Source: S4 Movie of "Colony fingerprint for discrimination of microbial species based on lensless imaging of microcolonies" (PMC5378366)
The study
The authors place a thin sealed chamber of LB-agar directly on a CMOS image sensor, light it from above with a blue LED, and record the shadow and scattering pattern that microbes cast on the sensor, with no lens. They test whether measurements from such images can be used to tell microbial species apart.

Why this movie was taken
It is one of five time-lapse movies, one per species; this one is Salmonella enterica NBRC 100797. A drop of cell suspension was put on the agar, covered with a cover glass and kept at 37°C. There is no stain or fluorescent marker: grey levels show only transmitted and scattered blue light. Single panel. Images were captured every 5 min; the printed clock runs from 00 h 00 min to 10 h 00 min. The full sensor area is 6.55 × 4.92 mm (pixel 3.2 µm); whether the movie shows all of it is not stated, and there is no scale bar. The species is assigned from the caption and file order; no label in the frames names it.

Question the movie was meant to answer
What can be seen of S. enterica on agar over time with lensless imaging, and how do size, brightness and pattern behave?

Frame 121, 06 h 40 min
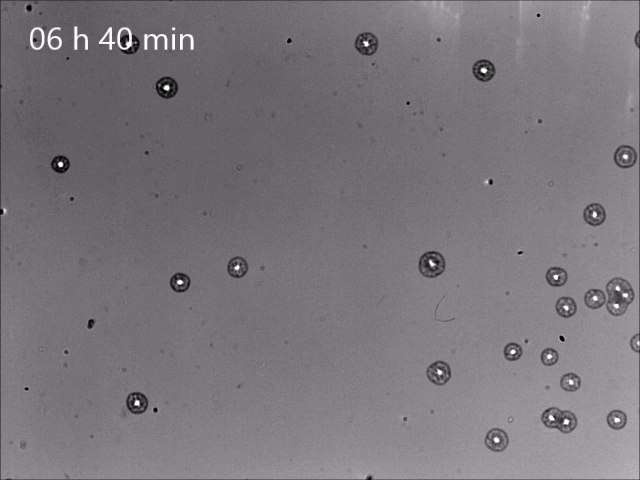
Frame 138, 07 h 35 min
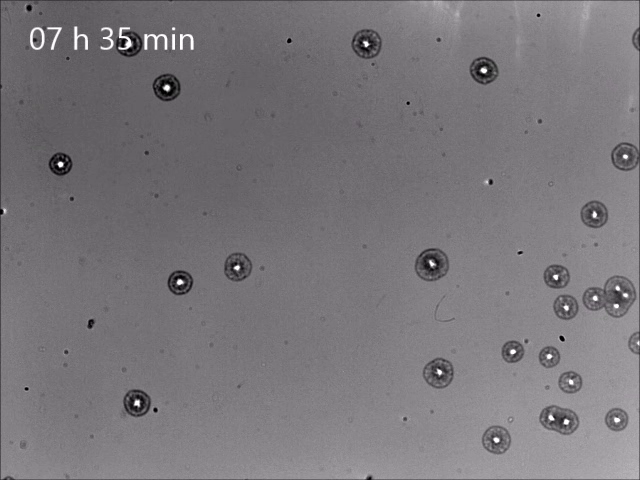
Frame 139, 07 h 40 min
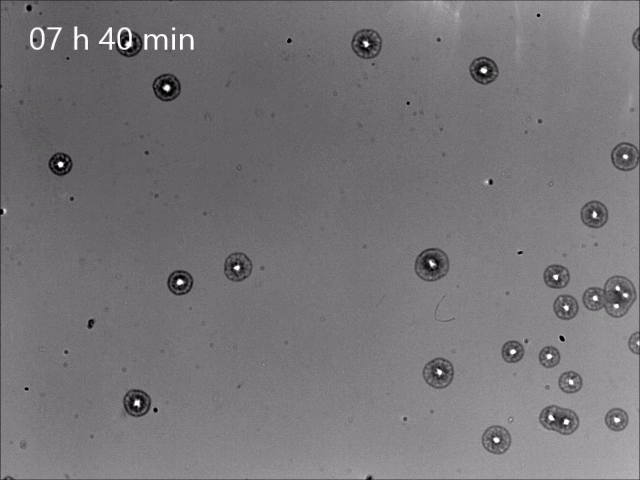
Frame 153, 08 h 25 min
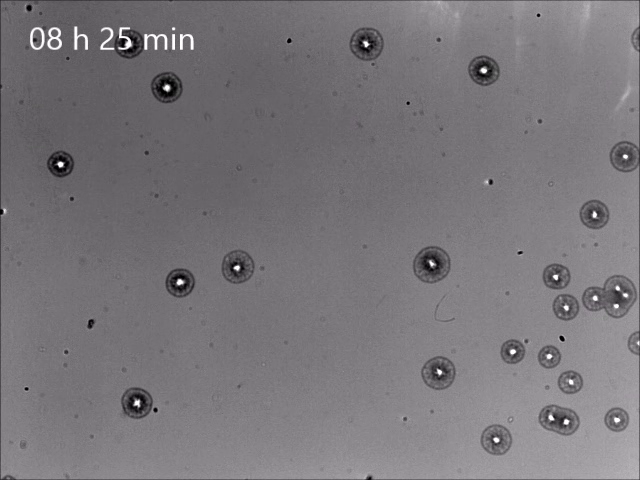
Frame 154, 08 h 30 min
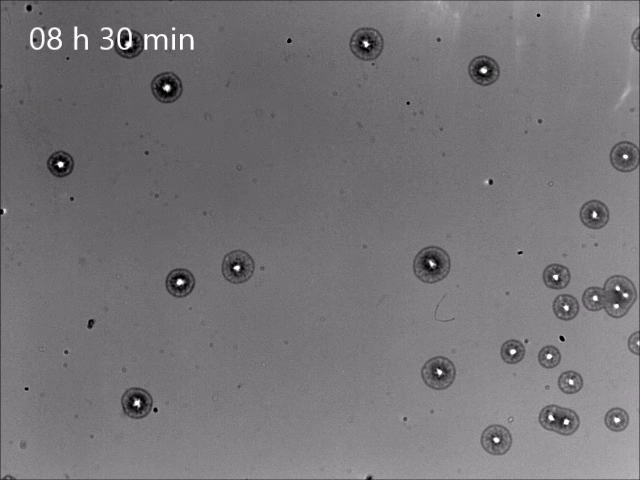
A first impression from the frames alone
Joined colonies become darkest between their founding centres. Seen: after the inner rims fade, the zone enclosed by the trio's three centres turns dark grey, and the pair develops a dark interior around and between its centres. Single colonies nearby remain pale at the same age. The notes follow the vanishing boundaries but do not explain this shading. Inference: opposing growth may compress cells at the contact and force them upward, making a thicker, more scattering ridge. The alternative is optical: a saddle between two mounds acts as a diverging lens and sends light away without any extra cells.

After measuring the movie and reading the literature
Dark gap between joined colonies needs no ridge
In two of three places where Salmonella colonies have grown together, the area between their starting points looks dark, but overlapping the ordinary shadows of the separate colonies gives about the same darkness, so it is not evidence that cells pile up at the join, although colony height was never measured.

What cannot be tested comes first: nobody measured colony height at these joins, so the cause of the dark zone remains inferred.

Salmonella colonies here are seen through their shadows on a bare sensor about 1.5 mm away. An isolated colony has a bright centre and dark skirt on the sensor, yet is darkest at its centre in the microscope. Grey level is therefore not thickness.

The dark zone is present at two of three Salmonella junction sites, all in one corner of one movie. At the end it reaches -0.62 in the pair and -0.65 inside the trio, against about -0.33 on the pair's outer sides and -0.23 to -0.37 in seven nearby small singles. The third junction stays pale at -0.29. The darkest pixels lie beside a founder rather than midway. Seven of 17 isolated colonies elsewhere are darker than either junction at the same radius, though on darker background.

Is extra cell mass needed? Each colony's free side is its own control. Multiplying the free sides predicts -0.60 for the pair and -0.59 for the trio, close to what is seen. It fails at the third junction (-0.52 predicted, -0.29 seen) and at frame 110. Those failures are all toward paler, so they give no support to a ridge. Over all species the rule is within 0.07 for eight of 12 pairs.

A ray model shows that a ridge-free saddle can reproduce the pair. It is not decisive. Its crease sharpness is free, the trio needs more smoothing than the pair, a sharp-creased 5 um ridge also fits the pair, simple addition of heights fits the trio and the third junction, and the trio cannot sense a bump. The pair is also darker than its size and position predict.

In the other four movies, eight of nine pairs are darker at the join than on their free sides. The effect is strong only in S. aureus and in two of three C. albicans pairs. E. coli joins are paler than the centres; P. aeruginosa joins are faint.

The source paper, read through its conclusions, mentions merging only as a selection rule. The nearest work opened shows new layers starting where thin E. coli colonies collide, and another shows that colonies focus light. The ridge is thus plausible biology, but this darkness does not show it. My reading, about 65% likely, is overlap of ordinary colony shadows.

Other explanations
1. Compression ridge of extra cells, about 12%. For: contact-point layering is known in E. coli under glass (PMC4208374); pair darker than size/position regression; a 5 um ridge with a sharp crease (0.5 px) also fits the pair, -0.58 to -0.61. Against: no excess beyond the product rule at pair or trio except a marginal -0.65 against a -0.64 limit; t3-t4 is paler than predicted; at smoother creases a 5-10 um ridge makes the pair and t3-t4 paler than seen. The trio does not discriminate: a 0-10 um bump changes the model by at most about 0.09.

2. Domes adding in height (stacked cells or blended mounds), about 15%. Model with refraction: pair -0.47 to -0.52 (too pale), trio -0.58 to -0.68 (fits, better than the saddle at -0.80 to -0.85), t3-t4 about -0.30 to -0.34 (fits). It therefore fits 2 of 3 sites and is not excluded.

3. Absorption or scattering without a lens effect: saddle -0.32 to -0.36, added heights -0.45 to -0.50 for the pair; too pale at the fitted attenuation, but that attenuation was fitted with refraction on. About 5%.

4. Rims crossing at contact: likely contributes at frames 105-115, not to the stable late state.

5. Drift, background or display artefact: not supported.

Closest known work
Nearest opened: PMC4208374 (keyword passages). Colliding E. coli microcolonies under glass on LB-agarose often start invading at the contact point. Same geometry and the same ridge idea; differs in species, monolayer stage and direct focal-plane evidence.

PMC4778909 (keyword passages): colonies are amplitude and phase modulators that converge light according to their profile. Same optics; nothing on joined colonies in the passages read.

PMC6542819 (keyword passages): height maps of merging microcolonies; no ridge at the join described in the passages read.

PMC9931332 and PMC13595988, keyword passages: nothing on junction brightness or height. PMC4763285: abstract only.

Left as new: only the description of a dark zone between founders in lensless images of joined colonies, and its comparison with the free sides.

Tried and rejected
- Log-contrast radial profiles: many empty inner values and two colonies catching neighbours' rims; linear contrast used instead.
- Size/position regression: trio mask leaked into K and L (r_eq 31 px), so its prediction was dropped; the pair result (darker than predicted) is kept as evidence for the first reader but does not separate ridge from overlap.
- Spacing trend (-0.64, -0.56, -0.30 at 14.8, 17.1, 22.7 px): only three junctions, one with a third colony, so not used as proof.
- Unsmoothed saddle: too dark, -0.95 to -0.97.
- Ridge test in the trio: not informative. Seam-shape test: a 5 um ridge puts a pale point mid-seam that is not seen, but the ridge-free saddle also misses the observed steady fade.
- My earlier wording that E. coli is "palest between" was wrong: its contact is paler than the centres but darker than the free sides.
- Seven literature searches found no report of dark junctions in lensless images.

